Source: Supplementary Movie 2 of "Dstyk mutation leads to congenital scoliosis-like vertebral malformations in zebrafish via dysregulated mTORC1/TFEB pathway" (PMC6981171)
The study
The authors study zebrafish carrying mutations in dstyk, which encodes a dual serine/threonine and tyrosine protein kinase, and ask what the gene does in the notochord and spine. Notochord cells contain large vacuoles, described as specialised lysosome-related organelles.

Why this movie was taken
It is the mutant half of a pair; Supplementary Movie 1 shows a wild-type embryo. A live, anaesthetised dstyk mutant embryo (which allele is not stated for this movie) was stained with the vital dye BODIPY TR methyl ester, which labels internal membranes (red), and its notochord was filmed by confocal microscopy from 20 to 30 hours post fertilization. There is one panel, with the notochord running lengthwise and neighbouring tissue above and below; which end is anterior is not marked. Frames are 10 min apart; the printed clock runs from 0000 to 09:09 (hours:minutes, counted from the start of filming). Scale bar 20 µm.

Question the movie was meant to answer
What happens to the internal membranes and vacuoles of notochord cells over this period in a dstyk mutant?

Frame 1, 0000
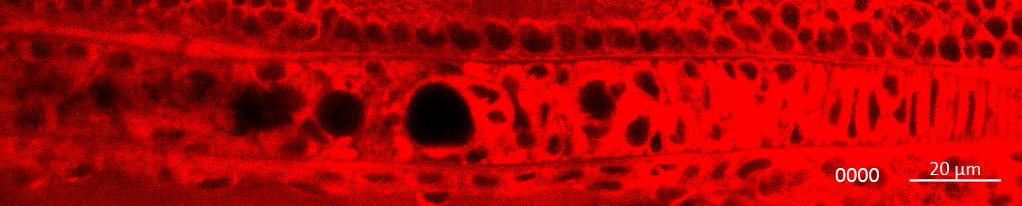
The notochord is a stiff rod along the embryo's axis, with an inner column of cells wrapped by sheath cells and extracellular matrix. Normally its cells first stack like coins. Inner cells then expand a fluid-filled vacuole, fed by membrane trafficking and by ion and water influx. Swelling against the sheath generates the pressure that elongates and straightens the axis, and maturation proceeds from anterior to posterior. BODIPY TR fills cytoplasmic membranes but leaves nuclei and vacuole lumens dark, so the movie can test whether cells lacking normal Dstyk can build, enlarge and keep vacuoles.

At about 20 hpf this mutant notochord already shows a maturation gradient. At one end, thin cells still span the rod as stacked coins; this end is probably posterior. Further along, cells are less orderly and hold smaller dark compartments, some of which are probably nuclei. Beyond them, one cell has a smooth-edged vacuole about 14 µm across in a rod a little over 20 µm high, with a rounder one of 9–10 µm next to it. A blurred dark body about 15 µm long beyond these is probably a third lumen, out of focus. Vacuole formation can therefore start in this mutant. Much of the surrounding notochord is still membrane-rich cytoplasm without large lumens. The paired wild-type embryo already shows about seven lumens this large or nearly so at the same clock time, but the two fields may sit at different axial levels, so immaturity is not excluded.

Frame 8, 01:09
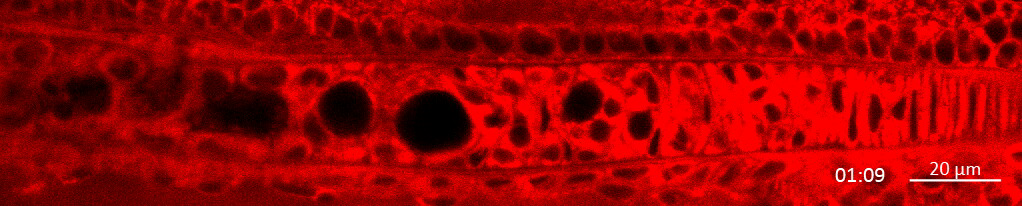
Vacuoles in the mutant notochord are still inflating, but slowly and in few cells. The largest lumen widens from about 15 to 16 µm while gaining no height, and its smaller neighbour rounds up from about 10 to nearly 12 µm. Ion and water influx with added membrane is probably still working in these cells, although a shift of the optical section could account for part of such small gains.

Toward the coin-stack end, a blurred, lobed compartment resolves within about 40 minutes into a dark, round lumen about 8 µm across, with two separate compartments of roughly 4 µm beside it. These stay separate for the next half hour. They may be small vacuoles that fail to fuse, or pieces of the lobed one, but a nucleus or a focus change is also possible. Cells between there and the coins remain membrane-rich, without large lumens, and the coins persist. An hour is too short to tell delay from failure.

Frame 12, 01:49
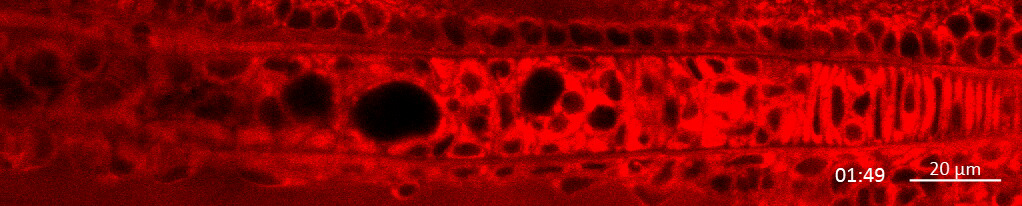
The largest vacuole in the mutant notochord is still gaining volume, but almost entirely along the body axis. It lengthens from about 16 to nearly 19 µm, mostly in the first half hour, while its height stays near 13 µm. Fluid influx and membrane addition probably continue, with expansion easier along the rod than across it. The sheath could contribute to this restraint, but membrane-rich cytoplasm still separates the lumen from both edges, so intervening cells probably matter too. A tilted section through an uneven vacuole is also possible.

The younger lumen nearer the coins also enlarges, from about 8 to 9–10 µm. Its two small companions remain separate, and their paler interiors make nuclei at least as likely as unfused vacuoles. The neighbouring large vacuole and those farther from the coins blur as they leave focus, so their fading is not evidence of collapse. Most cells toward the persisting coins still lack large lumens, keeping inflation patchy.

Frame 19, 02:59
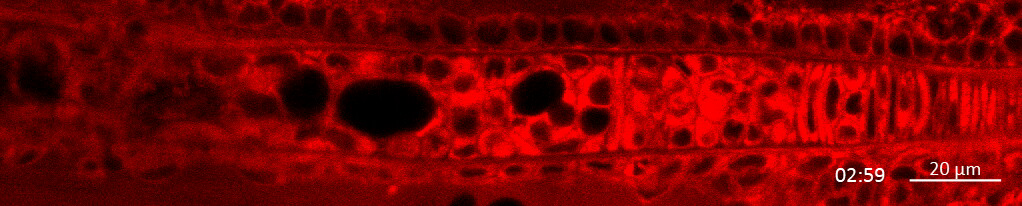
The mutant's established vacuoles keep swelling, still mostly along the rod. The largest lengthens gradually from about 19 to 21.5 µm while its height stays near 13 µm. It extends away from the coins, thinning the cytoplasm between it and its neighbour from about 5 to 2 µm. That neighbour sharpens at much the same size, which supports focus loss rather than collapse.

The younger lumen grows too, from about 9 × 10 to roughly 13 × 10 µm, adding nearly half to its area in section, and leans along the axis. Within the first 20 minutes it meets a paler round compartment and then stays pressed against it for nearly an hour without merging. The lasting difference in content suggests a nucleus pushed aside by the vacuole. An unfused compartment remains possible, because even wild-type vacuoles at a later stage can dock with one for hours before fusing (PMC7012607). A darker body nearby, probably a small vacuole, barely grows, to about 6 µm.

Cells between there and the coins remain membrane-rich. Lumen expansion thus works in some cells but is not spreading along the rod: three lumens exceed 80 µm² in section here, against about ten in the paired wild-type embryo at the same clock time, where they run on into the stack. The axial levels may differ, so the comparison is suggestive.

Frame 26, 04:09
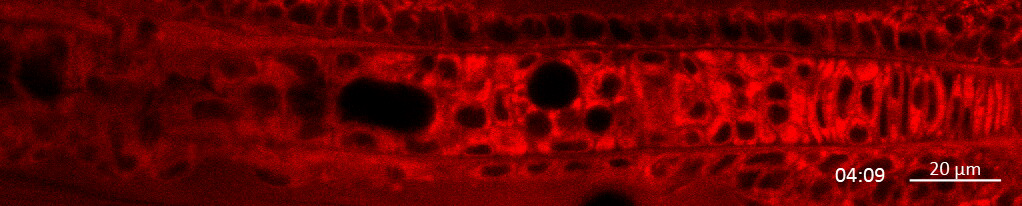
Vacuole growth in the mutant notochord has levelled off over this hour, at least in the optical section. The largest lumen holds at about 21 µm long, while its apparent height slips from about 12.5 to 11 µm and one end becomes blunter. Influx may have slowed, or surrounding cells may be pressing on it, but a shifted section could account for the small loss.

The younger lumen rounds up, from a tilted 12 × 9 µm oval to roughly 11 × 10 µm, with little clear volume gain. This suggests a pressurised vacuole relaxing as its neighbours shift. The paler compartment against it fades, returns and fades again without merging, so it probably moves through the section; fusion is not seen. The darker body stays at 5–6 µm.

The neighbour of the largest vacuole blurs within 20 minutes as tissue around it dims, so focus loss remains likelier than collapse, though rupture cannot be excluded. Cells nearer the coins hold many small compartments, many probably nuclei, but no new large lumen appears.

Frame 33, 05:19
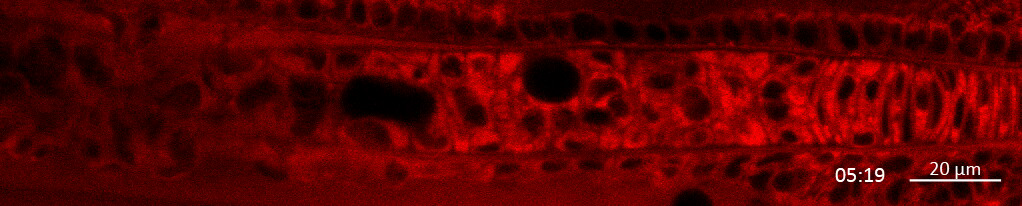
The mutant's younger vacuole has resumed growth along the rod, widening from about 11 to 12.5 µm while its height holds near 10 µm; most of the gain comes in the middle of the interval. This directional swelling repeats the largest vacuole's earlier behaviour. The largest itself stays near 21 µm long but narrows in section from about 11 to 10 µm. From about 04:29 a separate, paler compartment some 9 µm wide sits against its flank, and the vacuole bends around it. That compartment is a nucleus or another cell's unfilled compartment coming into the section or being pushed there, so the vacuole is being deformed rather than growing. A dark spot about 2 µm across appears against its coin-ward end.

Beside the younger lumen, a small irregular compartment opens over about 30 minutes into a crescent some 7–8 µm across, curled around a membrane-rich fold. The darker body next to it flattens from round to about 6–7 × 4 µm, as if squeezed. The crescent may be a lobed vacuole or several incompletely fused compartments, but an indented nucleus entering the section is also possible. It narrows by the end instead of rounding into a lumen.

The dim neighbour of the largest vacuole now appears as several small compartments; a late focus shift is likelier than fragmentation. The leading coins no longer stand straight but bow around spindle-shaped dark compartments, while the coins behind stay stacked.

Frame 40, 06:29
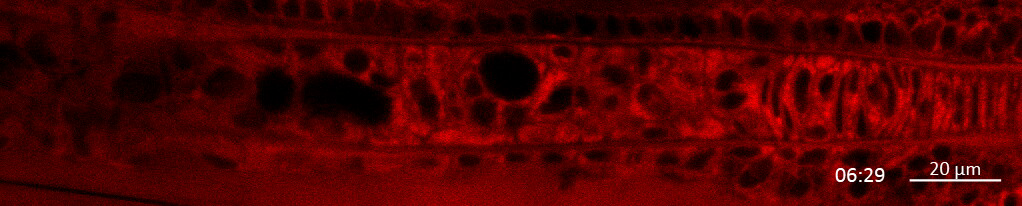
The mutant starts one further small vacuole, while its large ones mostly hold their volume. Beside the coin-ward end of the largest vacuole, the 2 µm spot gives way within about 20 minutes to a round compartment of about 5 µm, with a smaller one next to it, and then stays near that size. Rapid filling or entry into the section could each explain so quick an appearance. It sits alongside the largest vacuole in the same frames and is separate from it.

The younger lumen gains too little to call growth (about 12.5 × 10 to 13 × 10.5 µm). The largest stays near 20 µm long but arches over the paler compartment on its flank, which makes it lie more obliquely. The younger and largest lumens remain about 35 µm apart centre to centre, so this stretch of notochord has not measurably lengthened, although the whole rod slides through the field. The neighbour of the largest vacuole returns within 20 minutes as a single lumen; both then blur together and sharpen again by 06:29, with the neighbour about 8 × 9 µm, which argues against fragmentation.

Near the younger lumen, the crescent gives way to an angular, dark compartment about 7 µm across. Fusion with the flattened body could produce it, but that body is lost when the section shifts and no merger is resolved. Inflation has not visibly spread into the coins, whose leading members are increasingly curved and slanted.

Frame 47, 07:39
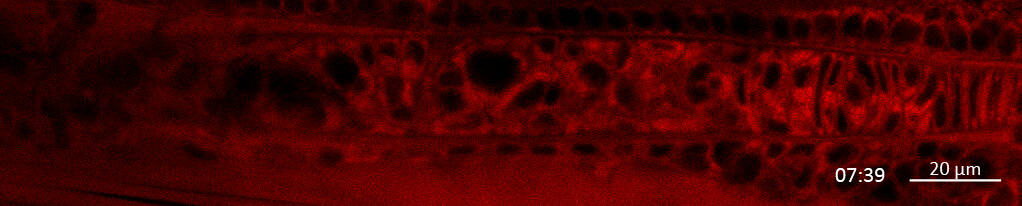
The small vacuole beside the largest one grows, so lumen expansion still works in this mutant cell seven hours in. It widens from about 5 to 7 µm, staying about 33 µm from the younger large lumen, which supports its identity. At 07:29 its blurred outline seems continuous with one of two smaller dark compartments beside it, and ten minutes later it is larger and pear-shaped. This is the movie's best candidate for a fusion, but one small compartment still lies against it and no membrane opening is resolved, so fluid influx or a shifted section could also explain the gain.

The younger lumen looks smaller, about 11.5 × 9 µm, and the largest dims to a blurred body arching over the paler oval on its flank. Both fluctuate with focus, so neither shows lost volume. The angular compartment now appears as two with membrane between them, weakening the idea that it formed by fusion. Several 4–5 µm compartments line the notochord edge near the growing vacuole, possibly sheath-cell nuclei or small vacuoles.

The main change nearer the tail end is loss of stacking. Cells that stood as coins some 55–95 µm from the younger lumen are now curved, slanted or wedged around small dark compartments, and straight coins begin only about 100 µm away. They leave the stack without inflating, as might be expected if weakly filled cells rearrange easily inside the sheath.

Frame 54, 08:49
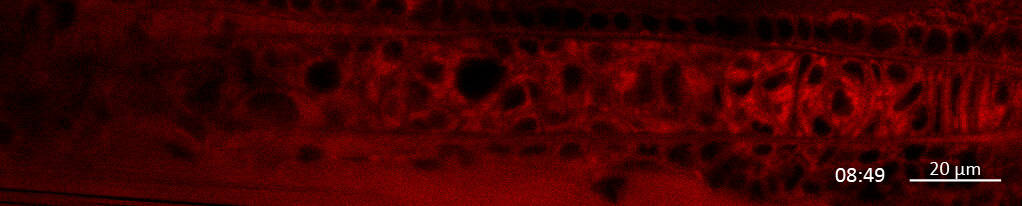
The activity is in the mutant cells bordering the coin stack, where flat cells have given way to curved ones. Ahead of the straight coins, membranes arc around a teardrop-shaped dark compartment about 5 × 6 µm, which sharpens from a paler, irregular outline after 07:59. It may be an early vacuole bending its neighbours, or a nucleus coming into the section. A rounder compartment above it, about 6 µm across, darkens at 07:49–07:59 and is gone by 08:19. That is too brief to call a vacuole forming and collapsing; focus movement is likelier. Straight coins remain only beyond about 100 µm from the younger lumen, and the cells that have left the stack still hold no large lumen.

Established vacuoles hold rather than grow. The younger lumen returns to about 12 × 10 µm at 08:29 before shrinking again with blur, so it has not emptied. The small vacuole reaches about 8 µm at 07:49 and then fluctuates between 7 and 8 µm with focus, about 34 µm from the younger one, so its growth has paused and this stretch shows no clear lengthening. The dim oval near it, about 10 × 7 µm, is the paler compartment that has lain against the largest vacuole for hours. It keeps its outline while the largest vacuole beside it fades to a blur, so it cannot show whether that vacuole is intact.

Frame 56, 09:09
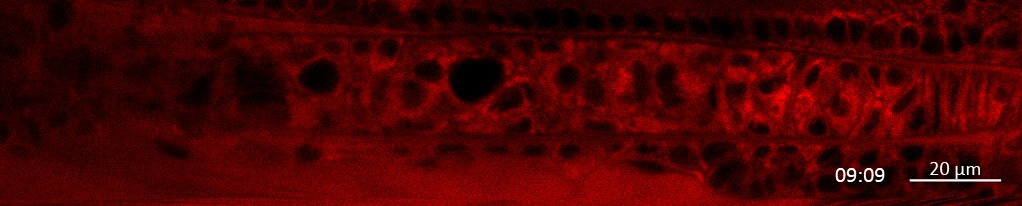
The mutant notochord ends the movie with its few vacuoles holding rather than spreading. The small vacuole beside the largest one measures about 8 × 7 µm, the same as at 08:29, so its return to that size in these 20 minutes is refocusing rather than renewed growth. The younger large lumen recovers to about 12 × 10 µm in step with it, which points the same way. The two stay about 34 µm apart.

The dim region beyond the small vacuole shows two stacked dark compartments with a faint membrane between them. They are best read as the blurred largest vacuole lying against the paler oval that has flanked it for hours, rather than a vacuole dividing. Near the coins, the teardrop fades and loses its edge within 20 minutes, weakening the early-vacuole reading.

Over nine hours, then, a few mutant cells inflated vacuoles while most kept small compartments and dense membrane. The straight coin stack receded from about 50 to 100 µm beyond the younger lumen, leaving crowded, irregular cells in its place. In the paired wild-type embryo, stacked cells over the same hours swell into a row of large vacuoles that nearly fills the rod. If the two fields are comparable, mutant cells leave the stack but fail to inflate.

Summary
Inner notochord cells inflate vacuoles by membrane trafficking and by ion and water influx. Swelling against the sheath normally stiffens and lengthens the axis. In this mutant, one cell already holds a 14 µm lumen at 0000, with a smaller one and probably a third beside it, while stacked coin cells mark the least mature end. The largest lumen lengthens to about 21.5 µm by 02:59, then stops growing and bends around a paler compartment on its flank from about 04:29. A younger lumen, about 8 µm by 00:39, reaches 12–13 µm by 05:19–06:29, then holds. A small vacuole appears beside the largest at about 05:39, grows from 5 to about 8 µm by 07:49, then holds to 09:09. It and the largest are visible together for two hours, so it is not a remnant of the largest, which can be followed as a dimming body to at least 07:49.

Meanwhile the coin stack comes apart without inflating. Straight coins begin about 50 µm from the younger lumen at first and about 100 µm from it at the end; the cells between become bowed, then irregular, around small compartments.

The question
In this dstyk mutant a few vacuoles form and enlarge (0000, 01:49, 05:39–07:49), but large lumens never become general, and most in-focus cells remain membrane-rich with small compartments at 09:09. In the wild-type movie, stacked cells swell into a row of vacuoles that nearly fills the rod; total lumen area in the section almost triples, from about 900 to 2,600 µm². In the mutant it is about 330 µm² at 0000, peaks near 400 and ends near 200, partly through focus loss. The two movies together support impaired inflation rather than an absolute block, in one embryo each and perhaps at different axial levels. No fusion or rupture is resolved; 07:29–07:39 is the one candidate fusion. Other work on a dstyk mutant found pre-vacuolar compartments docked on the vacuole without fusing (PMC7012607), which fits the many small compartments here, but this dye cannot separate those from nuclei. Whether the largest vacuole is intact at the end is unresolved, and nine hours cannot exclude a long delay.

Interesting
1. Neighbouring cells differ sharply: isolated large lumens sit among cells without them. Leftover maternal Dstyk could explain this. The transcript is maternally supplied, and the few maternal-zygotic mutants obtained lacked vacuoles entirely (PMC7012607). I am fairly sure of the pattern, less of the cause in this embryo. Tagged Dstyk protein, or mosaic rescue with labelled cells, would test whether each cell's supply sets its vacuole size.

2. Cells leave the coin stack without inflating, and the rod between landmarks 90 µm apart does not lengthen from 01:49 to 09:09. Loss of stacking may therefore not need vacuole swelling, or poorly filled cells may slip past each other in a low-pressure rod. The pattern is secure; the mechanism is a guess. Membrane-labelled cells tracked in three dimensions in both genotypes would show whether the cells intercalate.

3. Early growth is lengthwise: the largest lumen gains nearly 7 µm in length but no height by 02:59. Uninflated neighbours or the sheath may restrain it, and its later bending around a flanking compartment favours neighbours; this is moderately secure. Volumes in three dimensions, and ablation of neighbouring cells, would show what confines it.

4. Compartments touch for nearly an hour without merging (01:49–02:59). This alone says little, since wild-type vacuoles at later stages can dock for about four hours before fusing (PMC7012607), and nuclei are at least as likely. Nuclear and lysosomal-membrane reporters, with fast z-stacks in both genotypes, would decide.

